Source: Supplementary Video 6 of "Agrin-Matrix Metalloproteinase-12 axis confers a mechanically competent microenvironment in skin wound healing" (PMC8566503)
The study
The authors deplete Agrin or MMP12 with siRNA in skin cells and mouse skin, in some cases add sAgrin (a recombinant C-terminal Agrin fragment), and examine wound closure, cell mechanics and migration.

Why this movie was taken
It belongs to a set with control (Video 4) and MMP12-depleted (Video 5) cells. Here, human HaCaT keratinocytes depleted of MMP12 are treated with 10 µg/ml sAgrin. Grey is phase contrast; green arrows are local velocity vectors from particle image velocimetry (PIV), computed over the whole field, including areas without cells. Single panel; at the start the cell sheet is at the bottom and the cell-free gap above. By the methods, the gap is probably made by removing a hydrogel block from a sheet on fibronectin-coated silicone. Imaging is described as every 10 min over 24 h, but no clock is printed and the span of these 75 frames is not stated. Axes are labelled in µm; the printed values look large for the cell sizes, so treat the scale with caution.

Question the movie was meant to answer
How do MMP12-depleted cells given sAgrin move as a sheet, and how are speed and direction distributed across it?

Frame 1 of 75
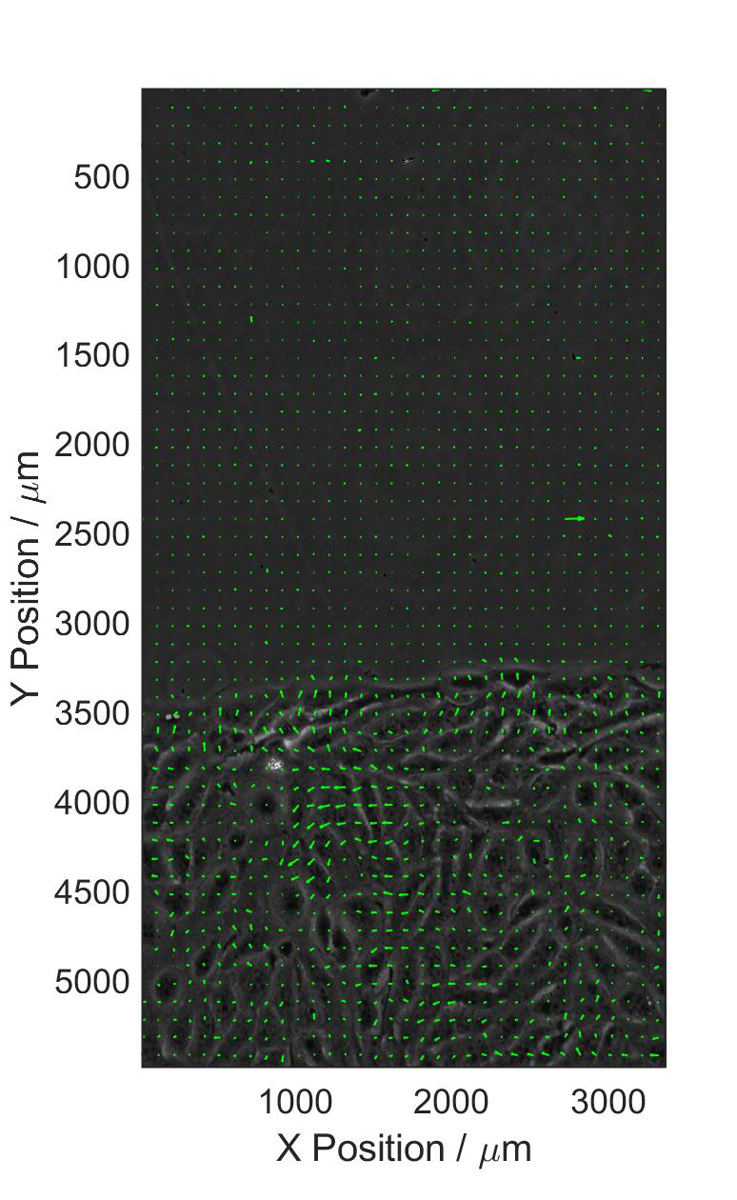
HaCaT keratinocytes form an epithelial sheet in which each cell grips the fibronectin-coated silicone through integrins and its neighbours through cadherin junctions. When an edge is freed, such sheets normally advance collectively: margin cells extend lamellipodia and pull on the substrate, while actomyosin tension passed through the junctions recruits and aligns the rows behind. Agrin is a matrix proteoglycan that the authors link to this mechanical competence, with MMP12 as a partner protease. These cells lack most of their MMP12, so the experiment asks whether soluble Agrin fragment can still support coordinated, gap-directed migration without it.

The sheet is still continuous and has barely begun to invade. Its margin is a smooth, gently bowed front without leader-cell fingers, and the first few rows lie stretched parallel to it, probably reflecting tension along the edge or the imprint of the removed block. Motion is already polarised there, with short vectors pointing into the gap. Deeper cells are not yet recruited: one patch behind the front moves mostly sideways along the sheet, and elsewhere vectors are small and mixed, suggesting that coordination is local. The few vectors in the empty gap are tracking noise. Whether outward motion spreads rearward cannot be judged from one frame.

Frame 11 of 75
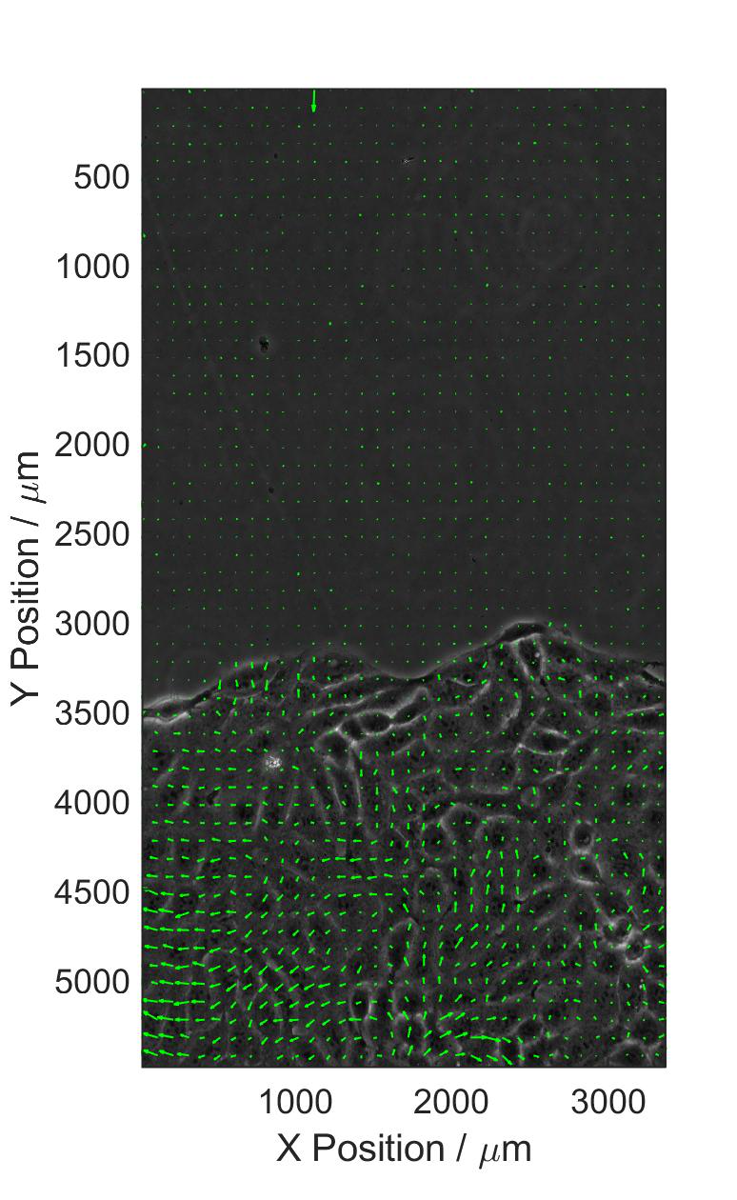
The sheet has begun invading, but unevenly: the straight margin has broken into two broad lobes separated by a concave stretch, while one flank has hardly advanced. The taller lobe has gained only about a cell length, and a cell at its tip with elongated followers behind suggests an emerging leader group. Lamellipodial traction probably wins locally there, while the smooth concave edge may be held back by tension along the margin, perhaps an actin cable; without an actin label this is a guess. Several front-row cells have lost their edge-parallel stretch and spread.

Outward motion at the taller lobe lasts through about ten frames before weakening, whereas the rest of the margin quietens two to three frames earlier. One step, between frames 4 and 5, is roughly twice as large at the front and also large deep in the sheet, so a longer interval there is likelier than a burst of traction.

Deeper cells have become more mobile without joining the advance. The strongest coordinated flow now runs sideways, far behind the slower flank, so neighbours are mechanically coupled but not polarised toward the gap. Scattered cells rounded or thickened, acquiring phase-bright borders, through division or contraction.

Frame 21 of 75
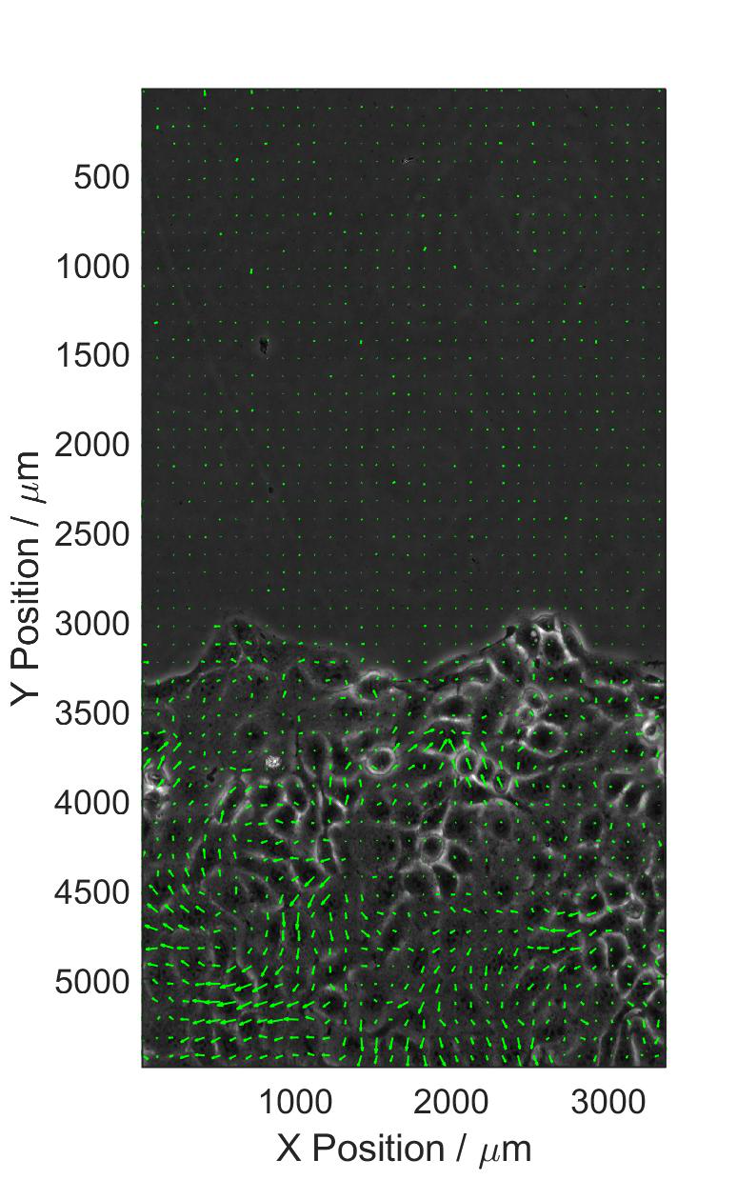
Invasion has switched sites. The shallow lobe beside the slow flank has sharpened into a pointed protrusion, while the lobe I suggested was an emerging leader group has gained little, and its tip cells have become compact with phase-bright borders. The new tip advanced by about one cell length. Its cells look flat and low in contrast, as expected if well-spread lamellipodia provide the traction. Outward vectors appeared first at this edge, then extended back through several rows, so followers were briefly recruited, probably by tension across junctions. By now that flow has largely faded: a pulse, not a steady advance.

Deep cells change course as a group. Their sideways stream behind the slow flank first veered toward the gap, around frames 15–17, then turned away from it by frames 19–21, while deep cells in the centre also began to move rearward. The deep tissue is therefore pulled or pushed as a coupled body, but its motion now opposes the direction of closure. More cells have rounded. One well behind the front rounded up, became irregular and flattened within a few frames, consistent with division, but persistent bright-bordered clusters suggest local contraction or crowding. Similar rounding occurs in the MMP12-depleted movie without sAgrin, so it is no sign of a response to the fragment.

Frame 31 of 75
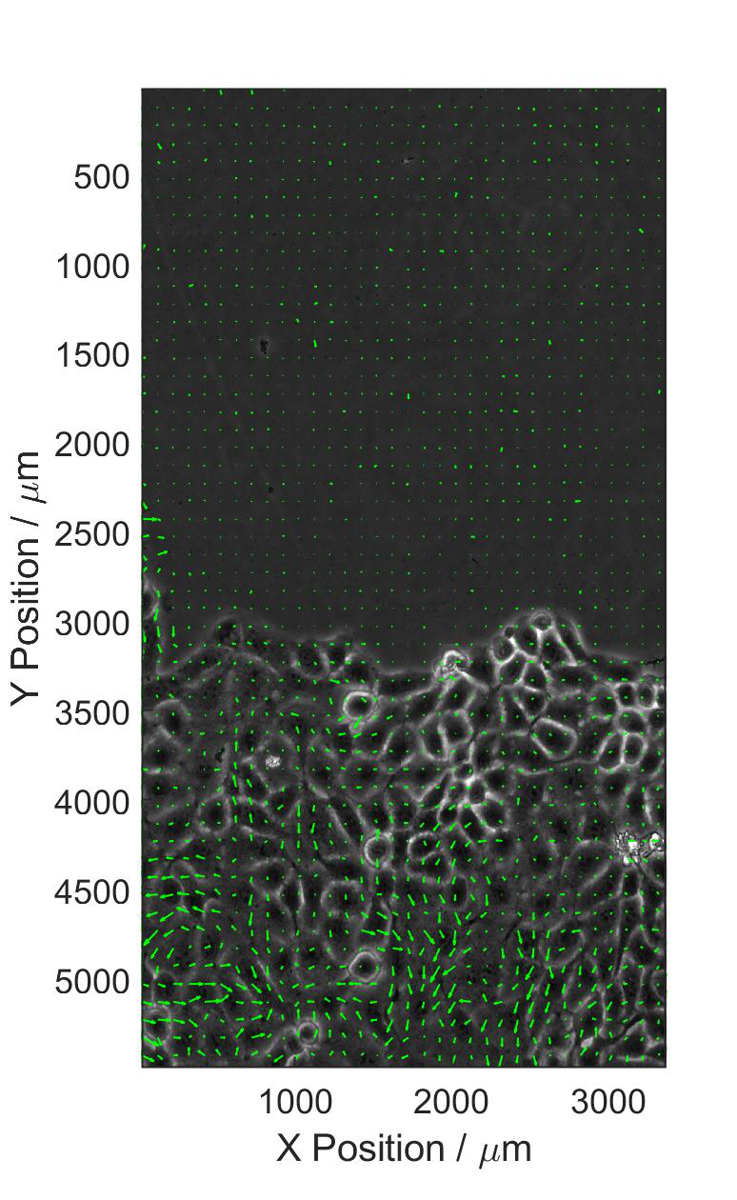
The front has largely stalled, and new invasion breaks out at the flank that had lagged. Both lobe tips held position, so the pointed protrusion's pulse was not sustained. From about frame 27, cells at the very edge of the field came into view and extended beyond both lobes, with local vectors growing stronger; they may be leaders of a finger lying mostly outside the field.

Proliferation adds cells without driving a visible advance. Beside the pointed lobe, a front cell rounded, stayed round for several frames and was replaced by a pair, while the margin there filled out slightly; another rounded cell behind the opposite flank also became two. Division therefore makes crowding a likelier contributor to the compact clusters. A marginal cell and two deeper cells became refractile and lobed, suggesting blebbing and perhaps death.

Far behind the front, the sideways stream behind the slow flank slowed, reversed and broke up, but the rest of the deep tissue kept moving away from the gap throughout the interval. Neighbours there share a direction for many frames, so coupling is lasting; what is missing is polarity toward the gap. Rearward pull from cells outside the field, or rebound after the earlier gapward drift, could produce this.

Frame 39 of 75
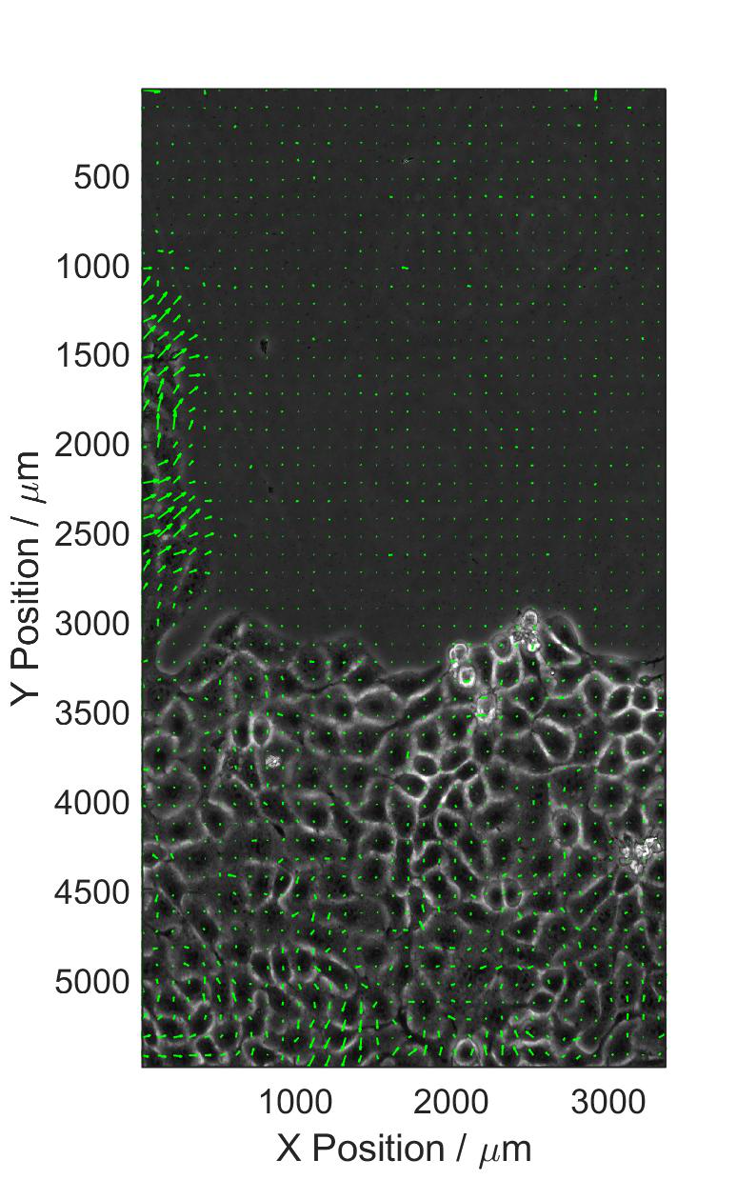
Collective invasion is now concentrated at the field edge. Cells there extended steadily into the gap, covering several cell lengths while the main front hardly moved. Their vectors stay long and mutually aligned, pointing forward and obliquely into the field, so this stream advances and widens together. That supports the earlier idea of a finger centred outside the field, though cells arriving from a neighbouring margin would look similar. These low-contrast cells are probably well spread and pulling strongly, with junctions keeping followers aligned.

The sheet beside it does not follow. Deep cells kept moving mainly away from the gap until about frame 37, then slowed to roughly two thirds of their pace at frame 31, and the part farthest from the stream has just turned gapward. Over the same frames several rounded cells split into pairs and more small, bright-bordered cells appeared. Added cells without forward escape may be crowding the sheet toward a jammed state, but a change of direction also passes through a slow phase. At the taller lobe's tip, cells became refractile and lobed, suggesting blebbing or death, which could help explain its failure to lead.

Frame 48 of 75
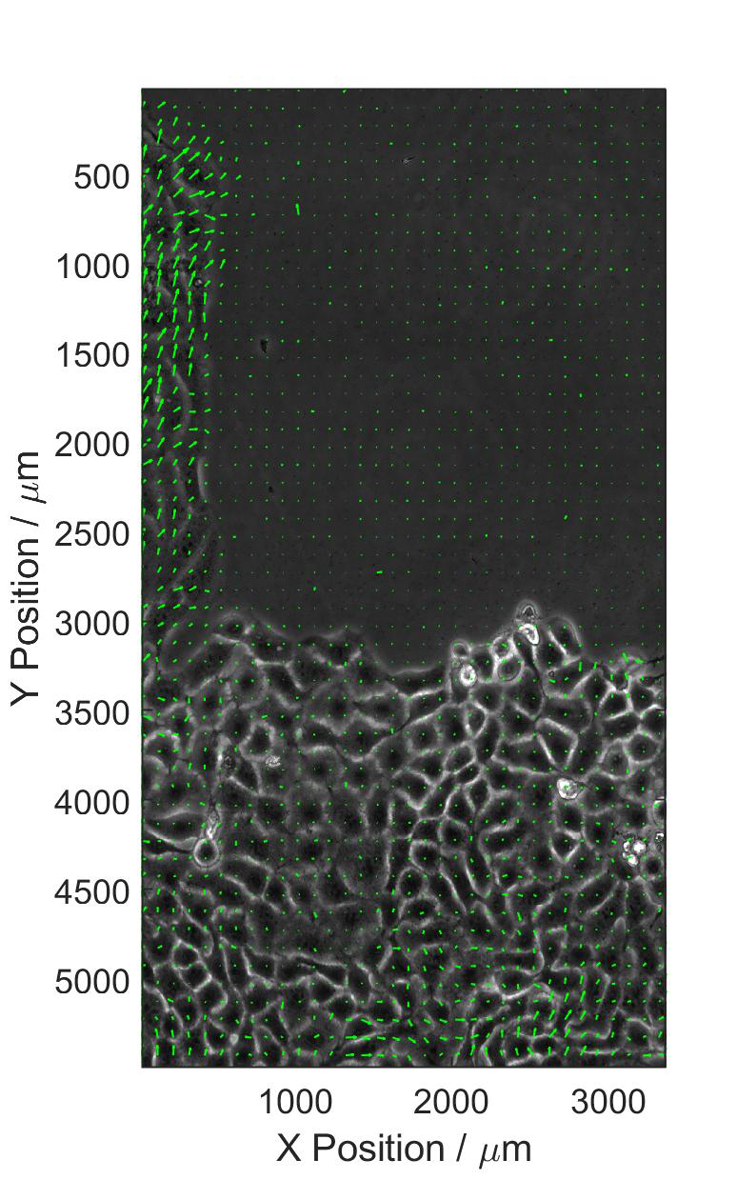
The stream at the field edge keeps invading, lengthening by several more cell lengths while widening little. Its vectors, earlier oblique, now point mostly forward along its length and splay outward near the tip. Cells along its smooth flank lie stretched parallel to travel, so tension there may be channelling the stream forward. Motion weakens toward its base, while the neighbouring front stays in place.

Deep in the sheet the flow has reversed. Cells that had been moving away from the gap turned gapward from about frame 41, with a growing sideways component by frames 46–48, but their speed kept declining. This motion hardly entered the nearly still middle rows, so it is not transmitted to the margin. Broad, flat cells there are as immobile as compact ones, which weakens crowding as the sole explanation; poor polarity or strong adhesion could also hold them.

Turnover continues. Two cells behind opposite flanks rounded, became lobed and shrank into refractile bodies, suggesting death, while a rounded deep cell flattened again, consistent with division.

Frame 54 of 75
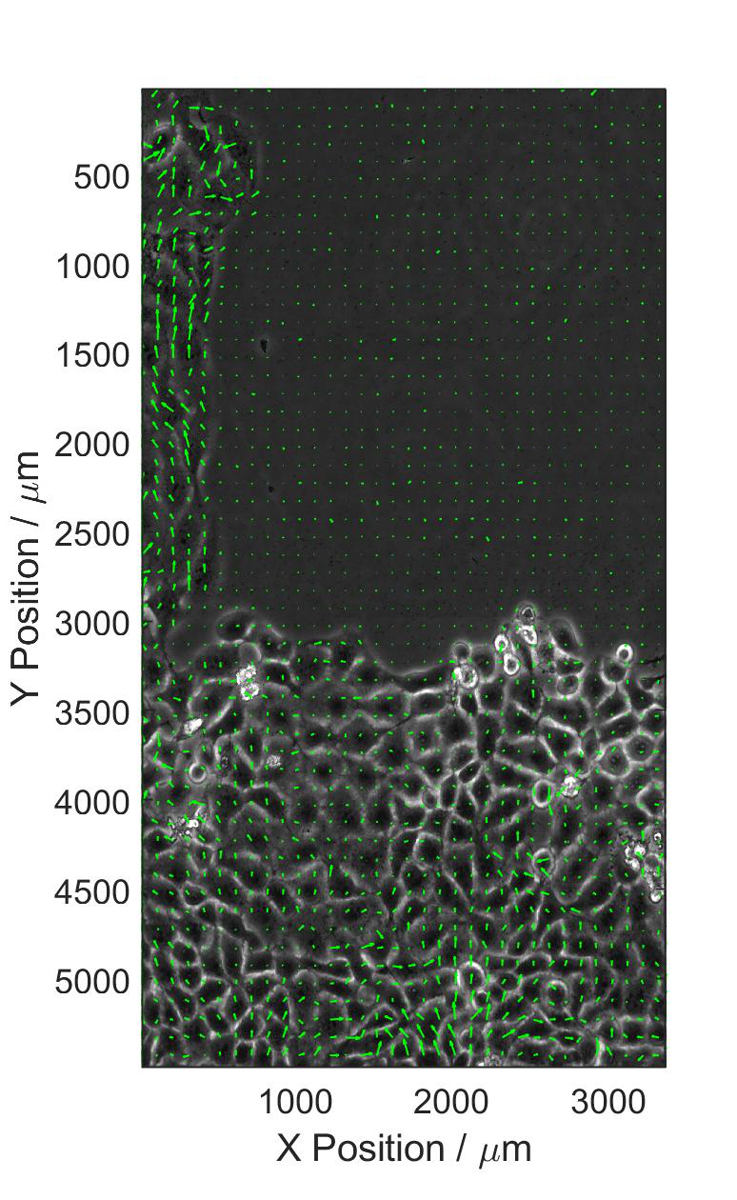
The edge stream's leading cells turn and spread sideways into open substrate, building a broad head on a narrow stalk, then lose coordination. Their motion swings from forward to outward, then drops by frame 54 to about a quarter of its frame-49 speed with conflicting directions; the head has stopped widening and shows more contrasted cell borders. One head cell near the field edge has just rounded up, through mitotic entry or lost adhesion. Leader protrusion probably faltered or split between directions, while the stalk, after a brief slowdown, still moves forward behind it.

Deep cells now sustain gapward flow rather than turning sideways, but it fades toward the middle rows and the margin stays put. A few cells in a compact mid-sheet patch also shifted gapward at about frame 49, then slowed within two or three frames. Faster cells behind slower ones should compress the tissue between them, so crowding may be building from the rear.

Cell loss near the lagging flank rises: two rounded cells became lobed and refractile instead of yielding daughter pairs, suggesting death, perhaps after failed mitosis. Rounding alone is therefore poor evidence of division here.

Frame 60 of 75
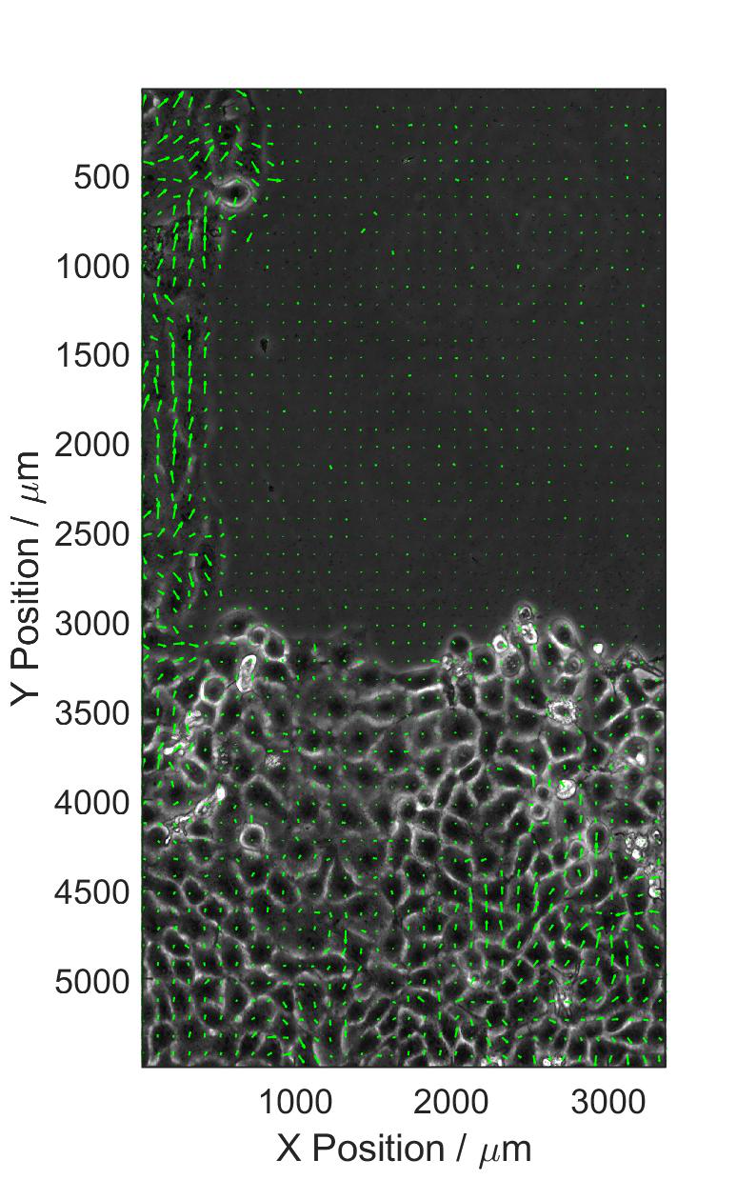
The edge stream recovers from its lapse in coordination. Its head cells realign and move obliquely forward and outward, advancing partly beyond the field, so the faltering was temporary. One cell then rounds at the head's flank, through mitotic entry or lost adhesion, while outward flow near it weakens. Fresh cells bulge at the stalk base, and nearby refractile remains are drawn into slanting streaks as local vectors point gapward, suggesting that shear or pull now reaches the adjoining flank.

Deep gapward flow shifts rather than stopping. Its strongest patch moves step by step toward the opposite flank and nearer the front, over about five frames. It reaches the rear of the middle rows but not the margin. That continuity fits a moving mechanical pulse better than unrelated local bursts, though one pass cannot establish a wave.

Division continues alongside loss: rounded cells at the pointed lobe and deeper in the sheet become pairs, whereas two rounded deep cells turn granular and lobed, suggesting death. Added cells still yield no net advance of the main margin.

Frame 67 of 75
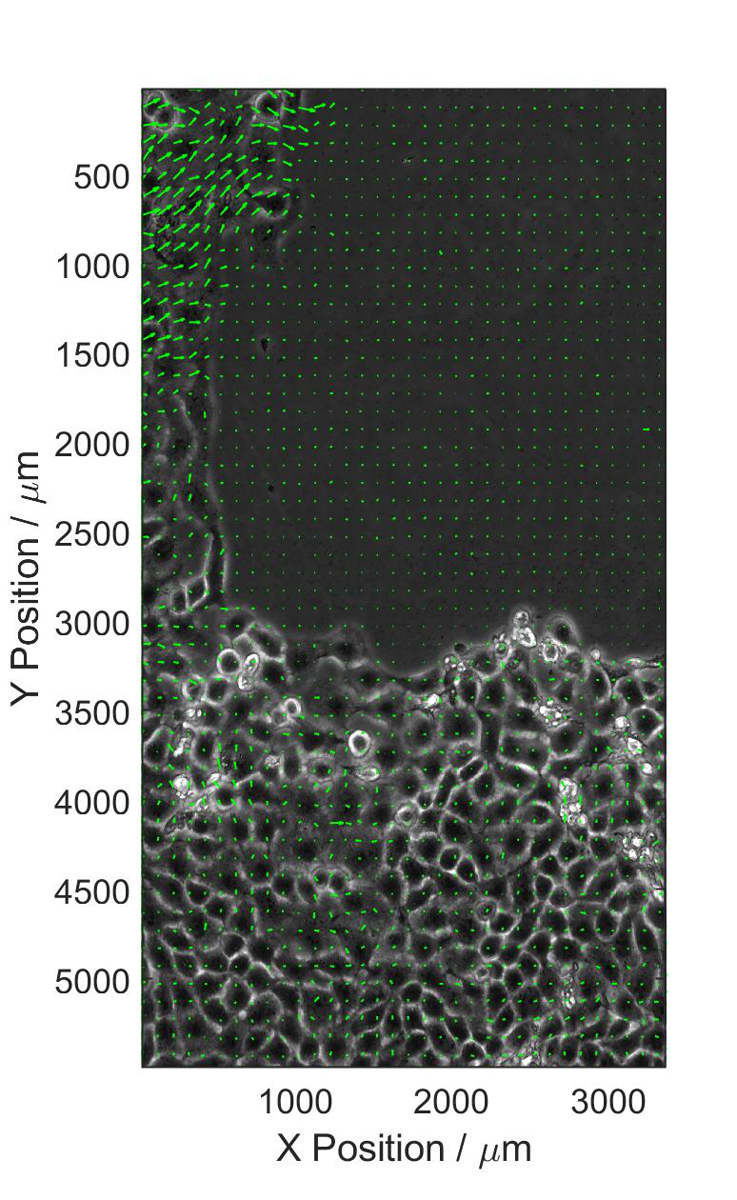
The edge stream now shifts from lengthening to widening at its head. Head and upper-stalk cells share long vectors pointing obliquely forward and outward into open substrate, so several rows move as one unit, probably pulled by flank lamellipodia and coupled through junctions. The rounded head cell split into two daughters that flattened at the edge, which settles it as mitosis; another pair formed from a rounded cell at the stalk base. Division thus adds cells within the stream, though traction probably drives its spread.

The lower stalk, after flickering sideways motion, slows to about half its earlier pace and shows sharper cell borders. The streaked remains beside it gather back into compact clusters, suggesting that pull on this flank relaxed.

Deep gapward flow died away over about four frames, leaving slow, mixed motion, so the patch that had shifted toward the opposite flank spent itself before reaching the margin. A damped mechanical pulse would do this, and so would loss of whatever pulled those cells. The main margin holds, apart from a slight bulge between the lobes. Rounding continues behind it: one deep rounded cell flattened, consistent with division, while another became a lobed refractile cluster, suggesting death.

